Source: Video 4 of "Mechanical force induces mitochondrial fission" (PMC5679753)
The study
The authors ask how mitochondria in cultured human cells cope with mechanical stress, using moving intracellular bacteria, pressure from an atomic force microscope tip, and growth on uneven surfaces.

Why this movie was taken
It belongs to the bacterial part. Shigella flexneri builds actin tails and propels itself through the cytoplasm. Live U2OS cells express GFP-Lifeact (actin) and matrix-targeted BFP (mitochondria), are transfected with mCherry-DRP1 at low level, and are infected with GFP-labelled S. flexneri. DRP1 is a GTPase known to assemble on mitochondria and act in their division. Colours are assigned: red, mitochondria; green, bacteria and actin together; white, DRP1. Two panels show the same field: left with green, right apparently without it. Title cards number the examples ("Example 1" opens the file); whether there are others is not stated. Blue and orange arrowheads are author marks on mitochondria at earlier and later times. Confocal time-lapse; a clock in seconds is printed (last frame 180 sec); frame interval not stated. Scale bar 2 µm.

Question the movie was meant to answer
Where is DRP1 on the mitochondria, and do DRP1 or mitochondrial shape change near moving bacteria?

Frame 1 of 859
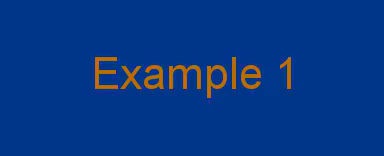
The system is a living U2OS cell whose mitochondria share the cytoplasm with a motile pathogen. Mitochondria are tubules that continually fuse and divide. DRP1, a largely cytosolic GTPase, is recruited to adaptors on the outer membrane, assembles into rings or spirals around the tubule and constricts it using GTP hydrolysis. In other work, ER contacts and local actin often mark and pre-narrow these sites, and many DRP1 clusters sit on mitochondria without dividing them. *Shigella flexneri* places IcsA at one pole, recruits N-WASP and Arp2/3, and is pushed forward by the growing actin tail, so it can press on organelles in its path.

The experiment asks whether that push changes mitochondrial shape or DRP1 position. Matrix BFP reports the mitochondrial interior, so a gap in it could be constriction rather than complete division; mCherry-DRP1 reports only the tagged pool, kept low because excess could itself alter division. Bacteria and Lifeact-labelled actin share one signal, so shape and movement must separate rod from tail.

The cell's state is still unknown: this frame is only the "Example 1" title card, showing no mitochondria, DRP1 or bacteria. The first image must supply the baseline, especially whether DRP1 already sits on mitochondria before a bacterium arrives.

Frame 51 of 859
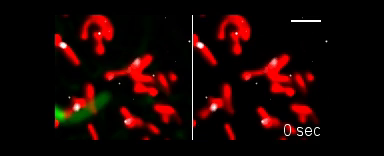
At the start of the record the cell already has DRP1 on its mitochondria, before any movement can be judged. Compact clusters sit on several separate tubules, including ones well away from the bacterium, so these need no contact with it at this moment, though earlier encounters are unseen. They are probably the standing pool of assemblies, many of which never divide a mitochondrion. The tiny specks off mitochondria could be cytosolic DRP1 or detector noise.

The mitochondria are mostly short rods, with one hooked and one branched. The branched one has a thin arm with DRP1 signal at both ends, so its matrix is narrowed but still continuous.

An elongated bacteria/actin structure at least 4 µm long, running out of the recorded area, lies across or against a mitochondrion carrying a strong DRP1 cluster. It is probably a *Shigella* with some actin. Its brighter end may be tail actin or a second bacterium; one time point cannot give its direction. Overlap could also be in depth, so contact and force remain unproven.

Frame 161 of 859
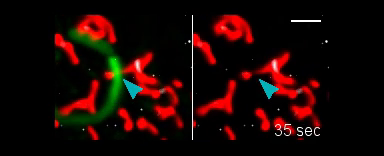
The bacterium drives across the thin arm of the branched mitochondrion, and the arm's matrix pinches there. The dim leading rod is the *Shigella*; the brighter trail behind it is its actin tail, densest near the rear pole and dimmer where older filaments are probably disassembling. This settles the direction left open earlier. It advances about 6 µm in 35 s without visibly stalling at the arm.

The arm keeps its full matrix signal as the tip touches it at 10 s, falls to about half as the tip crosses at 15 s, and is nearly interrupted by 25 s, with the end bulb beyond the near-gap. The dense tail reaches the arm only at about 30 s, so the bacterial body, not tail growth against the tubule, is the likely trigger. The arm was already thin, though, and matrix signal alone cannot prove division. No distinct DRP1 cluster marks the crossing; DRP1 stays at the arm's base and appears transiently on the bulb.

The first mitochondrion loses most of its DRP1 without dividing, so a cluster does not guarantee fission. The hooked one folds as the bacterium arrives, probably pushed.

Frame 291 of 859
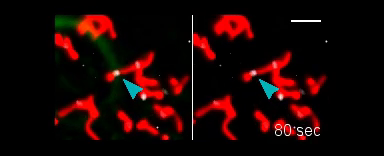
DRP1 now gathers on the pinched neck after the bacterium has gone, so here visible narrowing comes before DRP1 build-up. The *Shigella* moves on past the ring-shaped mitochondrion, while its tail stays along the path and fades at the neck to about a sixth in 40 s as its actin disassembles. The neck stays narrow without the bacterium against it, but its matrix signal roughly doubles between 45 and 60 s. That partial refilling, with the bulb still in place, favours constriction over completed division at 35 s.

DRP1 flickers faintly there at 50–55 s, drops back to background at 60–65 s, then builds from 70 s into a compact, bright cluster at 75 s that is dimmer but present at 80 s. The narrowed tubule probably favours DRP1 assembly, because a thin, highly curved membrane is easier to encircle. Residual tail actin could help recruit it, although little tail signal is left by then.

DRP1 also brightens on another mitochondrion off the bacterium's path, so contact is not required. The ring-shaped mitochondrion, deformed in passing, gains no lasting cluster and stays whole.

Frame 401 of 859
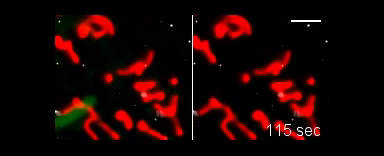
The pinched neck now divides: DRP1 is lost from it between 80 and 85 s, just as a matrix gap opens, and by 95 s the arm and bulb are clearly apart. The bulb rounds up and stays separate through 115 s, which makes fission much more likely than simple thinning, though outer-membrane scission is not seen directly. The order is bacterial crossing, narrowing, DRP1 build-up, then separation about a minute after the crossing. Force probably prepared the site and DRP1 probably finished the cut, its coat disassembling afterward.

The same mitochondrion also loses its lower branches between 90 and 95 s, within about 1 µm of the DRP1 cluster at its branch point. That cluster had already been fading and is nearly gone as the branches part. This break lies off the bacterium's direct path, so it may be ordinary fission or an indirect effect. The bright cluster on the neighbouring rod fades without dividing it.

A second bacteria/actin structure enters by 100 s and crosses another branched mitochondrion by 115 s; that tubule deforms but has not visibly broken.

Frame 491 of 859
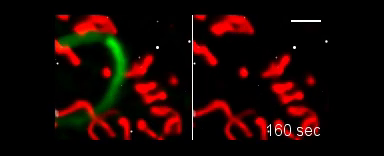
A second *Shigella* runs the same test on several mitochondria, and the outcomes differ. Its dim body leads and a dense actin tail follows, fading with age. It covers roughly 8 µm in 45 s along a curved path, about the first one's speed and without a clear stall; its long body bends, so it may be a dividing pair.

The branched tubule it crosses first thins by about a third at 115–120 s, as the body passes over it, then regains its width by 140–145 s. It stays continuous, grows a faint side extension and gains no lasting DRP1 cluster at the crossing. DRP1 remains at its far end. This tubule therefore yields and recovers, so deformation alone is not sufficient for fission, at least within this interval.

The bacterium then passes between the bulb and the blunting arm, which stay on opposite sides of the tail, further supporting the earlier division. Next it flattens the ring-shaped mitochondrion, probably by pushing, with no clear DRP1 build-up.

Away from this path, a V-shaped mitochondrion that carried diffuse DRP1 until 115 s rearranges into apparently separate pieces by 155 s, with no DRP1 visible at the break; ordinary fission or overlap in depth could explain it.

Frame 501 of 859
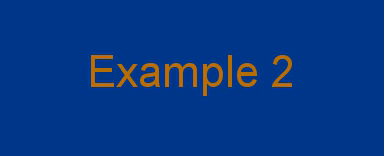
The first cell leaves the record here, last seen at 160 s, so the fates of its flattened ring-shaped mitochondrion and stretched branched tubule stay unknown. This frame is the "Example 2" title card and shows no mitochondria, DRP1 or bacteria, so nothing can be read from it about the system.

What carries over is one well-ordered case: bacterial crossing, matrix narrowing, DRP1 build-up, then separation about a minute later. Against it stand tubules that were pushed or stretched without visibly dividing, and DRP1 clusters that came and went without a cut. A single sequence could be coincidence on an arm that was already thin.

The second example is therefore a repeat test. If DRP1 again appears at a crossing only after the tubule narrows, and division follows, the idea that force prepares a site for DRP1 gains weight. DRP1 already sitting there beforehand, or a break without it, would suggest a different order or route.

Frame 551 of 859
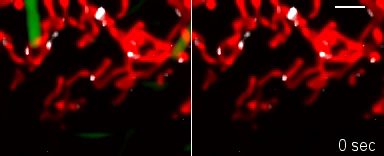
A new field, perhaps in another cell, opens with a more connected mitochondrial network than Example 1, and DRP1 is again on it from the first time point. A dense, branched mass joins thinner, dimmer tubules, which may be narrower or partly out of focus. Compact DRP1 clusters sit at the edge of the mass, on a tubule leading into it and where a thin tubule meets a short rod. These are away from the obvious bacteria, so current contact is not needed, though earlier encounters are unseen.

A thick bacteria/actin structure, at least 3 µm long, ends over a U-shaped stretch of mitochondrion. DRP1 clusters already lie on both sides of that end, within about 1 µm, so a later cut there could use pre-existing DRP1 rather than fresh recruitment. Another structure overlaps mitochondria near the opposite edge. Direction and force cannot yet be read; the faint thin streaks elsewhere are probably host actin or old tails.

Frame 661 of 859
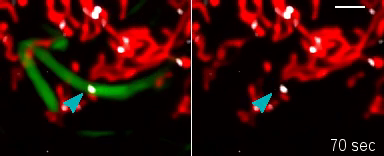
Two *Shigella* are now breaking up the network, and DRP1 appears at several of the breaks. One drives through the U-shaped mitochondrion, which was flanked by DRP1 from the start. Its matrix drops to about half at the crossing by 20 s, the DRP1 cluster nearest the crossing is gone by 30 s, and the last faint link is lost by 40 s, so existing DRP1 may have made that cut. This bacterium then slows from about 1.3 to 0.3 µm per 10 s, and its rear swings away from its old tail; it has probably met resistance.

The other keeps about 1.5 µm per 10 s, compressing the dense mass's lower edge and crossing a dim side arm. A faint DRP1 patch forms near the arm's tip at 30 s, as the bacterium arrives; only specks were there before. By 40 s an equally bright cluster lies beside the bacterium with a small piece, probably dragged there with the arm, and it strengthens about fourfold by 60 s. A matrix gap separates it from the mass, but an overstretched, unbroken neck could look the same.

The cluster joining the thin tubule to the short rod vanishes by 40 s as a gap opens there, just as the bacterium reaches it. The tubule fragments further by 70 s, probably under force, perhaps with DRP1.

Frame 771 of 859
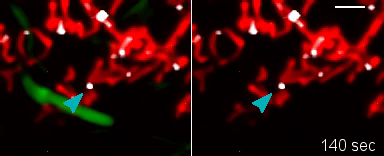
Both *Shigella* are now leaving the broken region, and DRP1 outlasts them there. One runs out through the remains of the U-shaped mitochondrion while its dense actin follows and older tail fades; the other pushes slowly outward, its tip moving about 4 µm in 70 s. The arrowed DRP1 cluster stays compact through 140 s, between the dense mass and the small pieces beyond it, although the tail beside it has gone. It is therefore not simply held by that tail's actin. From 80 s matrix signal returns between the mass and the cluster, and by 110 s matrix meets the cluster on both sides. The earlier gap therefore probably held a stretched neck that recovered, with the long-lived DRP1 coat now bridging it, although re-fusion or simple contact could look alike.

DRP1 also appears on the mass's previously compressed lower edge by 80 s and persists. That edge dims by about a fifth without a clear cut, only slightly more than the rest of the mass, so focus may contribute.

The pieces bent around the departing bacterium form a nearly closed ring by 140 s, with DRP1 at its top. Fusion, relaxation of a stretched but unbroken tubule, or return to focus could explain this, so some earlier matrix gaps may not have been completed divisions.

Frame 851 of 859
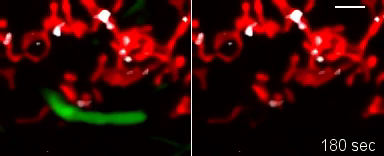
The arrowed DRP1 coat is lost between 140 and 150 s, leaving a clear matrix gap between the tip of the dense mass and the small piece beyond it. The mass's tip then draws back by 170 s, as if a tether had been released. Because matrix had met the coat on both sides just before, the cluster probably sat on a very thin remaining neck and finished its division. A gap as dark had opened here under the bacterium and refilled, so the coat's loss and the recoil are better evidence than the gap itself; the outer membrane is unseen.

Weaker DRP1 builds on the small piece's bacterium-facing side from 150 s and persists. By 180 s this piece has separated from its dim side arm, but DRP1 is not at that gap, so a thin link or focus change remains possible. The *Shigella* keeps advancing, about 2 µm in 40 s, bending as its dense rear actin pushes it.

The ring opens by 160 s and appears closed again by 180 s, so fusion or focus remains unresolved. Overall, both examples fit force-prepared sites being cut by DRP1, but neither proves causation.

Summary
Mitochondria are tubules that fuse and divide; DRP1 assembles around them from the cytosol and constricts them. *Shigella* pushes through the same cytoplasm on a growing actin tail that fades behind it.

In Example 1, a bacterium crossed a thin mitochondrial arm from about 15 s. The matrix signal halved at once and was nearly interrupted by 25 s, before the dense tail arrived. After the bacterium left, the neck partly refilled; DRP1 flickered at 50–55 s, built up from 70 s, peaked at 75 s and was lost by 85 s as a gap opened. Arm and bulb were clearly apart by 95 s. A second bacterium (100–160 s) thinned one tubule, which regained its width, and flattened a ring-shaped mitochondrion without visibly breaking either.

In Example 2, two bacteria disrupted a connected network. A U-shaped mitochondrion flanked by existing DRP1 lost its last visible link by 40 s. On a dim side arm, DRP1 appeared as the bacterium arrived (30 s), strengthened to a bright cluster by 60 s, outlasted the tail while the matrix gap beside it refilled, and disappeared at 140–150 s, leaving a clear gap. Force probably prepared sites that DRP1 then cut.

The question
Partly answered. DRP1 sits in compact clusters on tubules, at branch points, tips and junctions, often away from bacteria (frames 51, 551). Mitochondrial shape clearly changes near moving bacteria: tubules narrow, bend, flatten or fragment (161, 491, 661). DRP1 can also change there: it gathered on a neck that had already narrowed, then left as the neck separated (291, 401). In the second example DRP1 appeared with the crossing and left with the separation, but the order of narrowing and recruitment is less clear (661–851). Some crossings produced neither DRP1 build-up nor division, and some DRP1 came and went elsewhere. The study's companion movie of cells lacking DRP1 shows crossed tubules with matrix gaps that later refill, so a gap alone is not fission. This movie has no matched control or outer-membrane marker, and cannot prove that force recruits DRP1 or that every gap is fission.

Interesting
1. The neck in Example 1 stayed narrow after the bacterium left, and DRP1 became obvious about 40 s later, when tail actin there had mostly gone. A lasting constriction, perhaps held by ER or residual actin, could act as a mechanical memory. The order is clear in one case; the holding mechanism is a guess. Test with ER and outer-membrane markers, brief actin depolymerization after crossing, and DRP1 knockdown.

2. DRP1 coat lifetimes differed: roughly 10–15 s for the sustained cluster in Example 1, but about 100–110 s in Example 2, beyond loss of the adjacent tail. In other U2OS cells the lag from cluster to fission averaged 76 ± 40 s, and only a few percent of clusters divided a mitochondrion in 10 min (PMC4755738), so two events cannot separate force from normal spread. Scission may depend on neck width or tension. Test with endogenously tagged DRP1, super-resolution imaging and many events.

3. Some crossed tubules thinned and recovered, one matrix gap refilled before its final separation, and apparent fragments formed a nearly closed ring that reopened and closed again. This could reflect elastic resistance or rapid re-fusion; confidence is low because focus may contribute. Test with volumetric imaging, photoactivated matrix protein and cells lacking mitofusins.

